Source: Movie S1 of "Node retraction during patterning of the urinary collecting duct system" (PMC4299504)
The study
The authors culture embryonic mouse kidneys and film them to learn how the branched urinary collecting duct tree is shaped as it matures.

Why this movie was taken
It is the source of the stills in Fig. 1, a low-magnification view of about half of one kidney. The kidney was isolated at E11.5 from an Lgr5-EGFP-ires-CreERT2 knock-in embryo and grown in low-volume (Sebinger) culture; no drug treatment is described. The view looks like transmitted light; no fluorescent readout is described and the green tint is not explained. The figure labels ureter, collecting ducts and immature nephrons. In this culture nephrons crowd the outer cortex, while the inner medulla is relatively empty, so its ducts are easy to see. Single panel, no printed clock or scale bar. Images were taken every 15 min; the Fig. 1 stills are from 9.4 days of culture and 1.2 days later, and are 1.07 mm wide. Whether the movie has exactly these limits and this width is unsure. The movie number comes from the file's caption; the supplement also mentions a wider, partly colour Movie S0 of the same culture.

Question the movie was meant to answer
Does the arrangement of the collecting duct tree change over time in this culture, and if so, how?

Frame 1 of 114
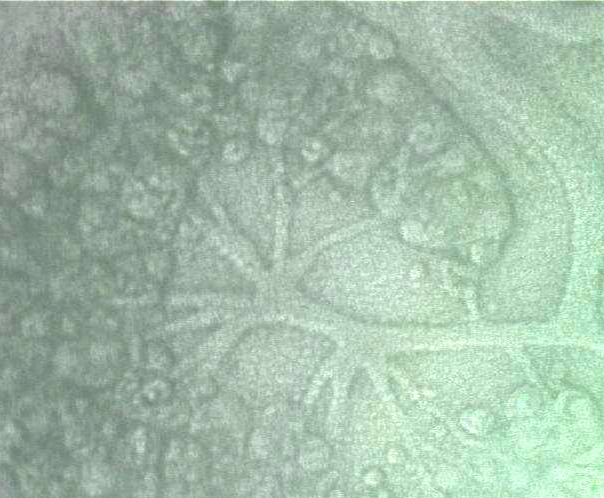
This cultured mouse kidney is built around a branched epithelial tree, the collecting ducts, which descend from the ureteric bud. In kidneys generally, bud tips respond to GDNF from the surrounding cap mesenchyme through the receptor Ret and keep branching [PMC4760680], while Wnt9b helps induce that mesenchyme to form nephrons [PMC3928513]. Nephrons then join the tree and drain through it toward the ureter. Stroma fills the space between ducts, and probably both it and the epithelium can exert forces on duct shape.

After roughly nine days in culture, if the movie matches the figure stills, the tree is already elaborate. The ureter curves past one nephron mass as a wide pale band, and a broad trunk, one of its main branches, runs from it into the medulla. The trunk opens into a hub from which about half a dozen ducts fan out toward the cortex. The upper central duct leaves the hub as a single stem and forks only at the edge of the nephron zone. A second cluster leaves the trunk just before the hub, and several of its ducts share almost one origin. Rounded immature nephrons crowd the periphery, whereas the medullary stroma between the ducts is nearly empty, so each junction is readable.

Repeated bifurcation alone would be expected to give mostly two-daughter nodes. Many ducts meeting at one point hints that junctions may have been remodelled, but one frame cannot show that. The test is whether these junctions move.

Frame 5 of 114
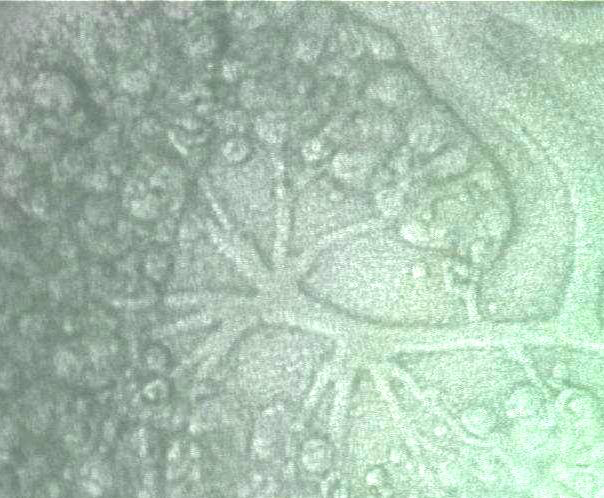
The collecting duct tree keeps its layout over this interval, about an hour at the stated imaging rate. The same ducts meet at the hub, the lower cluster still leaves the trunk just before it, and the wedges of medullary stroma between neighbouring ducts keep their shapes. No junction has clearly moved along a duct, split or merged. The lower ducts and some nephrons look crisper, but this is probably a change of focus, not duct elongation or new tubule formation.

That stability sets a limit on speed: if junctions are being remodelled, they move too little in an hour to stand out here. This is plausible for an epithelial tube, because shifting a branch point would require many cells to rearrange, change shape or divide while the wall stays continuous. So the many-ducted hub still cannot be explained as either an early branching pattern or a product of later remodelling.

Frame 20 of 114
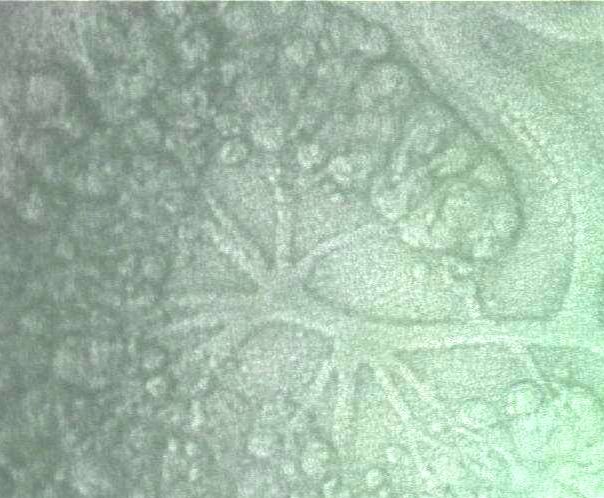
The collecting duct tree keeps its connections after nearly four more hours at the stated imaging rate, but its parts are not all still. The same ducts enter the hub, the lower cluster remains a separate set of origins just upstream along the trunk, and the notches around the hub stay within a few micrometres if the figure's width applies. Against that fixed hub, the upper duct nearest the ureter swings about 10 µm toward the trunk, and rounded nephrons at the inner edge of the cortex creep inward by a little less. This is about a cell diameter, and because neighbouring parts move by different amounts, culture drift alone does not explain it. The fork of the upper central duct, out at the nephron zone, has barely moved. So ducts and nephrons are shifting slowly at a few micrometres per hour, which is not yet branch-point remodelling.

The cortex changes more in appearance. In the nephron mass nearest the ureter, rounded lobes stand out more clearly, possibly as tubules lengthen and fold, though focus contributes. A large rounded nephron on the opposite side of the medulla fades into the crowded tissue; neighbouring detail blurs with it, so I would not read this as nephron loss.

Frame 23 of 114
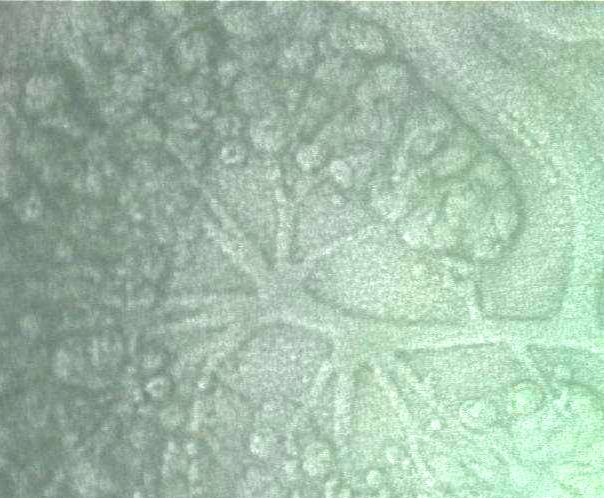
The collecting duct tree holds its arrangement over these 45 minutes at the stated imaging rate. The same ducts join at the hub, the wedges of stroma between them end at the same places, and the lower cluster keeps its separate origins along the trunk. Duct walls and crotches sharpen and soften from one time point to the next without progressing in one direction, so I would not read this as epithelial movement. Junction remodelling, if under way, remains too slow to detect here, and the stillness cannot separate slow cell rearrangement from a tree at rest.

The nephrons also show no clear growth or new connection to a duct. The lobes in the mass nearest the ureter change in clarity without a consistent change in shape, which weakens my earlier suggestion that tubules there were lengthening and folding; changing focus is the simpler explanation.

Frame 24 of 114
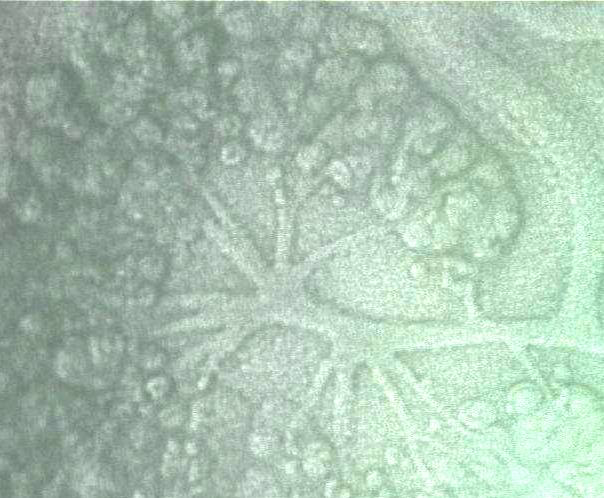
The collecting duct tree does not visibly rearrange in this single 15-minute step. The same ducts enter the hub, the crotches between them stay in place, and the lower cluster keeps its separate origins along the trunk. Several ducts now look like narrower, more sharply defined rods, but the dark borders of the trunk and of the nephron mass near the ureter soften at the same time. A shift in focal plane explains both better than ducts constricting or lumens closing across the whole tree at once.

For the same reason, I would not read the curved tubule now clearer in that nephron mass as newly formed or newly looped. Apparent duct width in one frame is therefore a poor guide to epithelial shape here. Where ducts join is more reliable. No junction moves in this step, but the fork of the upper central duct now sits about a cell diameter nearer the hub than at the start, so it deserves following over longer intervals.

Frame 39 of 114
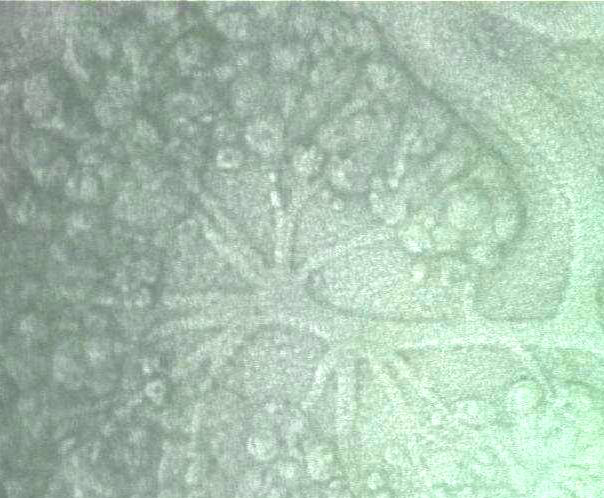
The collecting duct tree keeps its connections over nearly four hours at the stated imaging rate, but one branch point is moving. The upper central duct leaves the hub as a single stem and forks near the nephrons, and the crotch of this fork has travelled about 20 µm toward the hub if the figure's width applies. A bright bead on that duct began level with the crotch and now lies beyond it, on one of the two limbs, while the notches at the hub have hardly moved. The junction has therefore moved through the epithelium; the whole duct has not merely drifted. Stem is being converted into limb, probably by cells rearranging between one shared wall and two, though no cell can be seen.

The upper duct closest to the ureter swings a further 10 µm or so toward the trunk along most of its length and narrows the stromal window between them. The near corner of the lower cluster shifts about 10 µm toward the hub. Nephrons at the inner edge of the cortex also creep inward, so pressure from the cortex or a shrinking medulla could contribute. Cortical nephrons, including the large rounded one opposite the ureter, fade or sharpen without clear growth or new connections, so I would not read loss or maturation there.

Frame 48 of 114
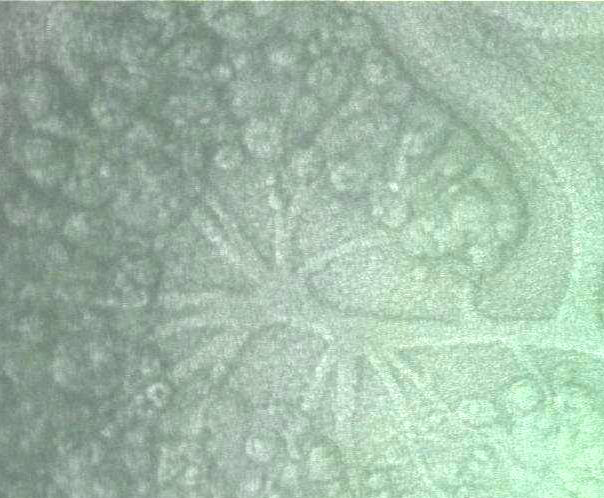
The collecting duct tree keeps the same connections over these two and a quarter hours at the stated imaging rate, and the upper central fork continues to open toward the hub. Its crotch moves in by about another 9 µm, and the limb nearer the ureter now stands apart from its partner for most of its length. About 90 µm of shared stem remains, if the figure's width applies, and it has become broader than at the start while each limb has not. That fits two tubes being separated from the outside inward. Over nearly twelve hours the crotch has moved some 45 µm, about 4 µm per hour, slow enough for cells to exchange neighbours or divide while the duct wall stays continuous.

The lower cluster still leaves the trunk at its own origins, but the rounded wedge of stroma between it and the hub narrows by roughly 10 µm as the cluster's near edge shifts toward the hub. The upper duct closest to the ureter drops slightly at its outer end, toward the trunk, while its inner part stays put, so it now curves a little more. The large rounded nephrons opposite the ureter blur and reappear in place, so the cortex shows no nephron loss or clear growth.

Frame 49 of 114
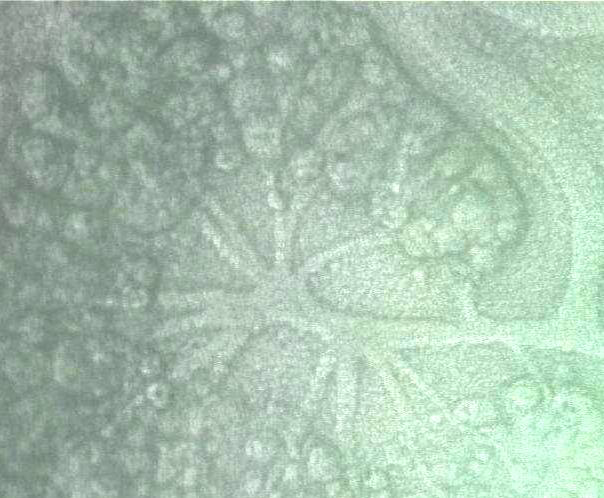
The collecting duct tree does not visibly rearrange in this 15-minute step. The same ducts enter the hub, the lower cluster keeps its own origins along the trunk, and the rounded wedge of stroma between the two groups ends at the same place. The upper central fork also stays where it was, as expected for a junction that moves only about a micrometre per frame.

What changes is which depth of the tissue is sharp. The lobes of the nephron mass near the ureter and the walls of several lower ducts become crisper, while a large rounded nephron beyond the upper ducts loses its outline. Nephron growth or loss would be unlikely to produce such opposite changes in separate places within minutes, so I read no maturation, death or new connection in the cortex.

The upper duct closest to the ureter keeps its gentle curve despite this refocusing, so the curve is probably its true form. That does not show what force shaped it, and its base at the hub stays put.

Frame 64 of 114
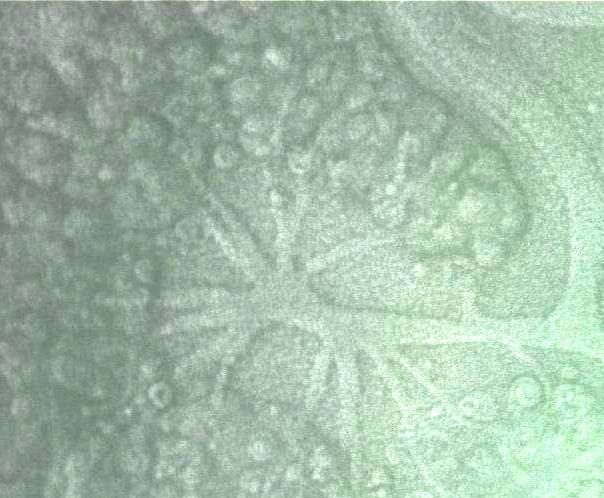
The collecting duct tree keeps its main connections over these three and three-quarter hours at the stated imaging rate, while its medullary spaces keep shrinking. The upper duct nearest the ureter moves about 10 µm closer to the trunk if the figure's width applies, and the facing border of the trunk rises slightly toward it. The rounded stromal wedge between the hub and the lower cluster narrows by roughly 10 to 25 µm, as the cluster's near edge shifts toward the hub and the hub-side border advances into the wedge. Ducts that began as separate groups are thus drawing together, perhaps because the trunk between them shortens or widens.

The two limbs of the upper central duct now resolve clearly as a V on a shared stem. This is not a duct newly splitting, since the fork was present from the start, out at the nephron zone. Its crotch holds about 90 µm from the hub in this interval, so its inward movement seems to have paused, although the stem just below it broadens a little.

A round nephron structure beside the ureter becomes a sharp ring without clearly enlarging, giving no good evidence of dilation or maturation.

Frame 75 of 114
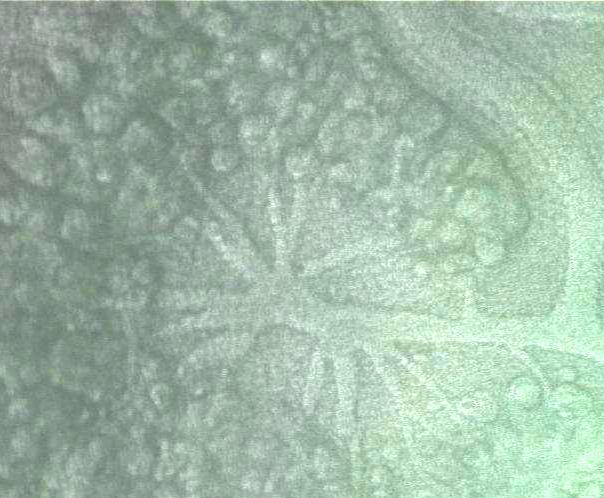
The collecting duct tree keeps its connections over these two and three-quarter hours at the stated imaging rate, and the upper central fork moves inward again. Its crotch shifts about 15 µm toward the hub if the figure's width applies, leaving a shared stem of roughly 80 µm. The bright bead on one limb hardly changes its distance from the hub, so the stem is shortening at its outer end as the limbs separate; the duct is not sliding as a whole into the hub. Cells at the crotch probably exchange neighbours or change shape to divide one tube wall into two, but the movie does not resolve them. If this continues, both limbs should come to enter the hub directly.

The upper duct nearest the ureter is softer but still traceable, and the stromal window between it and the trunk narrows further, mainly because the trunk border rises. The lower cluster keeps its separate origins while edging closer to the hub. A neighbouring duct can be traced farther into the cortex, but focus explains this better than growth. Cortical nephrons gain and lose clear outlines in place, and the ring beside the ureter softens again, giving no sign of dilation or maturation.

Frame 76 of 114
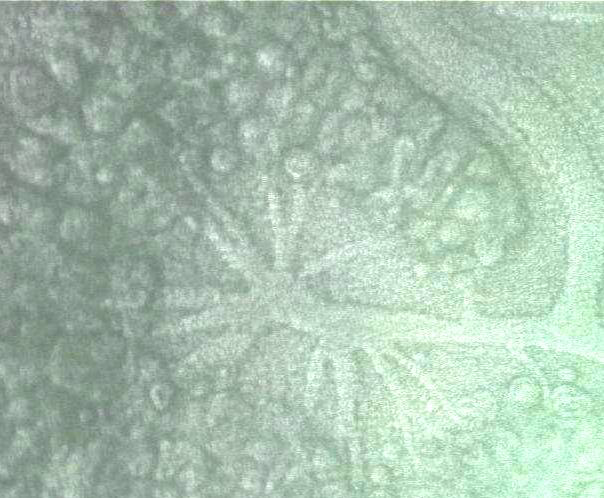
The collecting duct tree does not measurably rearrange in this 15-minute step. The same ducts enter the hub, and the two limbs of the upper central duct still meet on a shared stem. That stem looks no shorter than one frame earlier, which is expected at the fork's slow pace and does not mean that its movement has stopped.

In the lower cluster, the ducts closest to the ureter separate more clearly into diverging rods, while the rounded stromal wedge beside them loses its dark border. Epithelium is unlikely to split and extend that far in minutes, so a shift in focal depth is the better reading: these ducts probably lay close together already.

Two rounded nephron structures beyond the upper ducts sharpen into rings at their existing positions. That suggests a wall around a paler centre, but not new lumen formation or growth. The upper duct nearest the ureter can be followed from the hub to the nephron mass and has not moved.

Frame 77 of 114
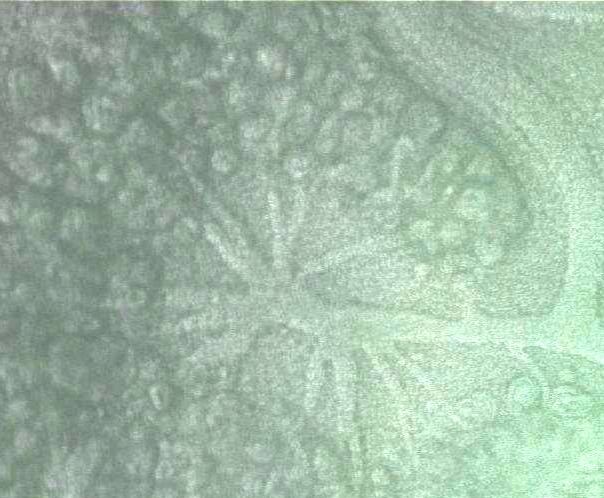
The collecting duct tree does not measurably rearrange in this 15-minute step. The same ducts enter the hub, and the two limbs of the upper central duct still converge on a shared stem whose length has not measurably changed. One frame is too short to reveal a branch point that shifts by about a micrometre in that time.

The upper duct on the far side from the ureter sharpens into a narrow rod, while the ducts below it and the diverging ducts of the lower cluster fade. Such opposite changes within minutes fit a shifted focal depth better than one duct constricting while others disappear. The two nephron rings beyond the upper ducts also lose their clear centres without moving, so I would not read this as lumens closing.

The upper duct nearest the ureter remains traceable and still meets the hub at the same place, so the narrowed stromal window beside it is a lasting change of shape rather than a trick of focus.

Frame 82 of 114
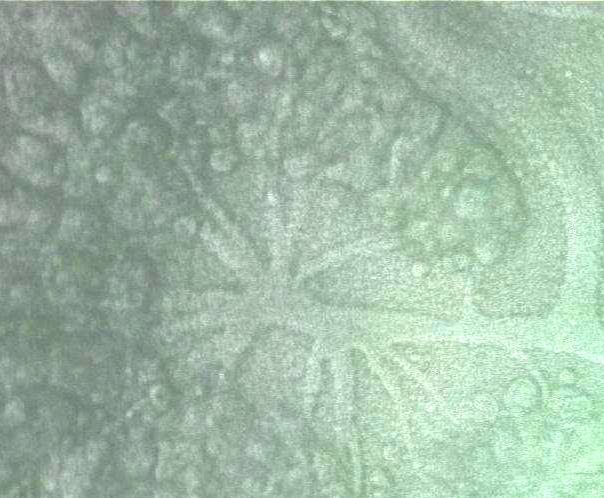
The collecting duct tree keeps its connections over this hour and a quarter at the stated imaging rate, about twenty hours into the movie. The same ducts enter the hub, and the lower cluster still leaves the trunk at its own origins.

The upper duct nearest the ureter has both walls traceable and still runs in a gentle curve from the hub to the nephron mass. It no longer approaches the trunk measurably, so the closing of the stromal window between them, which went on for much of the movie, seems to have slowed or stopped.

On the far side from the ureter, a long thin duct beside the shorter one can be followed almost to the hub. It was already faintly present, so this is probably a closely spaced pair coming into focus, not a new branch. The upper central fork is soft at its base; its crotch has not clearly advanced, and any shortening of the stem is within the blur. Lobes in the nephron mass brighten and fade in place without clear growth.

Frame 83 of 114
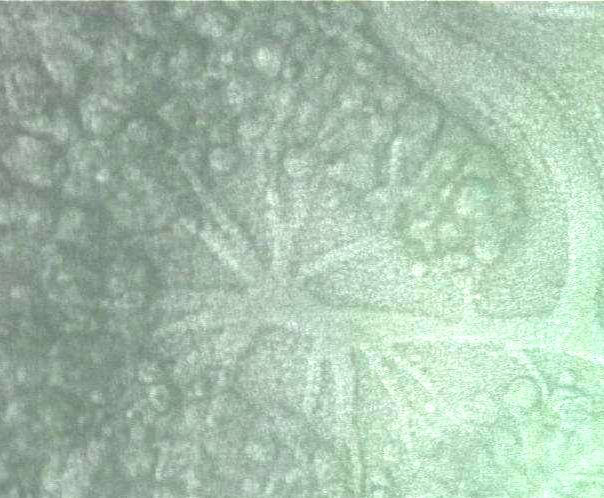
The collecting duct tree does not measurably rearrange in this 15-minute step. The same ducts enter the hub, and the lower cluster keeps its own origins along the trunk.

On the far side from the ureter, the long thin duct and its shorter neighbour now stand apart as two rods converging toward the hub. Both lie where they did before, which supports a closely spaced pair rather than a new branch. Whether they share a short stem or enter the hub separately is still unresolved. The upper central duct shows mainly one sharp limb, so its fork cannot be tested, and I would not read this as two limbs fusing.

In the nephron mass nearest the ureter, pale lobes separate more clearly and look like folded tubules, but they sharpen in place while the mass's outer border softens. Refocusing explains that better than tubule growth or coiling within minutes.

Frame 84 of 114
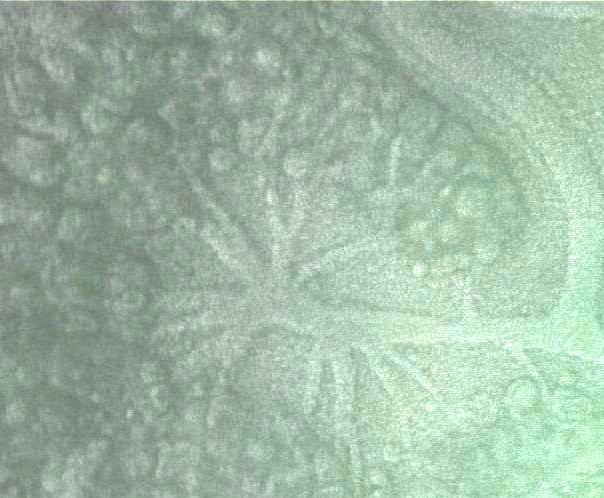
The collecting duct tree does not measurably rearrange in this 15-minute step. The same ducts enter the hub, and the lower cluster keeps its own origins along the trunk.

The upper central fork is readable again: its second limb reappears beside the first, and the two converge on their shared stem much as before. That supports my view that the limbs had not fused. The resolved stem is still roughly 75 µm long if the figure's width applies, so the limbs have not yet reached the hub, and a single step cannot show whether it is shortening.

On the far side from the ureter, the long thin duct and its shorter neighbour fade in place, while a faint strand below the lateral ducts becomes easier to follow toward the hub. It is probably an existing duct at another depth, since a tube is unlikely to grow that far within minutes. Cortical nephrons lose contrast in place, with no clear growth or loss.

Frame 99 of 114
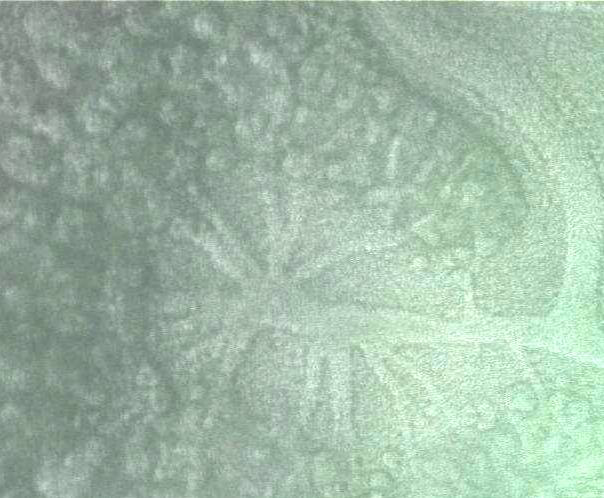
The collecting duct tree keeps its connections over these three and three-quarter hours at the stated imaging rate, and the upper central fork continues to open. Its crotch edges about 10 µm toward the hub if the figure's width applies, and the stem below it broadens from about 35 to 40 µm or more, whereas each limb keeps its own width. The stem is therefore becoming two tubes lying side by side, and blur alone would have broadened the limbs too. This fits a junction moving inward as cells in the shared wall rearrange, although dilation of the stem itself could also contribute.

The rest of the tree is quieter. The lower cluster keeps its own origins along the trunk, and the stromal wedge between it and the hub narrows only slightly. The upper duct nearest the ureter can be traced farther toward the nephron mass, but it neither straightens nor bends beyond what blur could produce. The hub itself shifts by about a cell diameter away from the ureter. Cortical nephrons, including the ring beside the ureter, fade in place, giving no evidence of loss.

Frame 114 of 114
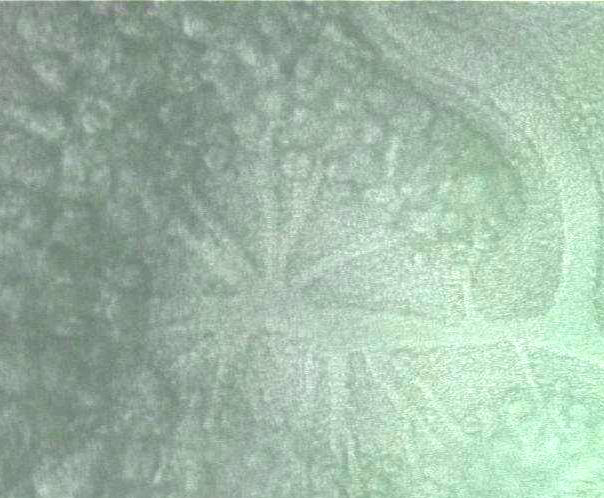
The collecting duct tree ends this interval, about three and three-quarter hours at the stated imaging rate, with the same ducts meeting at the hub. The upper central fork is now its clearest feature: both limbs can be followed outward into the nephron zone, and inward they spread almost from the hub, leaving little stem that is a single narrow tube. The stem broadens again, to about 50 µm if the figure's width applies, while each limb stays as narrow as before, so the limbs appear to lie side by side down to its base. The stroma-filled gap between them ends farther out and advances little here. That fits the last shared length being absorbed as its cells rearrange, but blur hides whether two separate lumens already reach the hub.

The upper duct nearest the ureter keeps its gentle curve and its place at the hub. The border of the stromal wedge fades and returns, and a round nephron between the central limbs and the cortex sharpens into a ring without enlarging.

Over roughly 28 hours the ducts largely keep their connections, but the layout does not stay fixed. The central fork has moved inward past a bead on its own limb, and the lower cluster has drawn closer to the hub. This is gradual remodelling toward a many-ducted hub.

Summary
The collecting duct tree is a continuous epithelial drainage network: ducts from the nephron-rich cortex converge through medullary stroma on a hub and a trunk that branches from the ureter. Over about 28 h most connections persist, but the layout is remodelled. At the start, the upper central duct leaves the hub as one stem, roughly 130 µm long if the figure's width applies, and forks near the nephron zone. At 5.75 h (frame 24) about 115 µm remains, at 11.75 h (frame 48) about 90 µm, and at 18.75 h (frame 76) about 80 µm. At the end the gap between the limbs closes about 70 µm from the hub, but the stem below it has broadened from about 20 to 50 µm, as two limbs lying side by side would. The crotch moves at 2 to 4 µm/h on average, fastest in the first twelve hours and with a pause around 12 to 16 h, or only about 1 µm per frame. The lower cluster also draws toward the hub, and the upper duct nearest the ureter swings toward the trunk. Cortical nephrons mainly blur and sharpen, so their maturation cannot be judged.

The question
Yes: the tree's arrangement changes by a branch point shifting toward the hub. A long-stemmed Y becomes a V whose limbs spread almost from the hub. Frames 1, 24, 39, 76 and 114 show it best for the upper central duct. Drift does not explain it, because a bead on the duct stays at a constant distance from the hub while the crotch passes from just outside it to some 55 µm inside it. Focus alone is unlikely, because the stem widens steadily while single ducts keep their width. This could produce many-ducted hubs from earlier bifurcations. A fainter fork in the lower cluster may also move hubward, less surely. The movie answers mainly through one convincing event; late frames are blurred, and it gives no view of cell rearrangement, division or force.

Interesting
1. The crotch between the trunk and the upper duct nearest the ureter stays within about 10 µm while the central fork travels past the bead. Remodelling is therefore probably local, perhaps set by junction age or tension. Fairly sure of the difference, unsure of the cause. Track all nodes in 3D with labelled epithelium, then cut single ducts by laser and measure recoil.

2. The stromal wedge between the hub and the lower cluster narrows from about 175 to 100 µm, mostly by frame 90 (frames 1, 48, 90). The intervening trunk may be shortening or the hub broadening, bringing separate duct groups together. Fairly sure of the narrowing, unsure of the cause. In other kidney tubules, cells intercalate by convergent extension [PMC3928513]; mosaic membrane labelling could show whether trunk cells do, and inhibiting ROCK or myosin could test whether contractility is needed.

3. The upper duct nearest the ureter swings about 40 µm toward the trunk, mostly in the first 19 h (frames 1, 39, 76), with its base nearly fixed and little change in curvature, while nephrons at the inner cortex creep inward by up to 25 µm or so. The nephrons may be pushing, or the medulla may be shrinking. Fairly sure of the swing, unsure of the cause. Measure the duct's 3D length and local proliferation, and ablate the neighbouring nephrons.

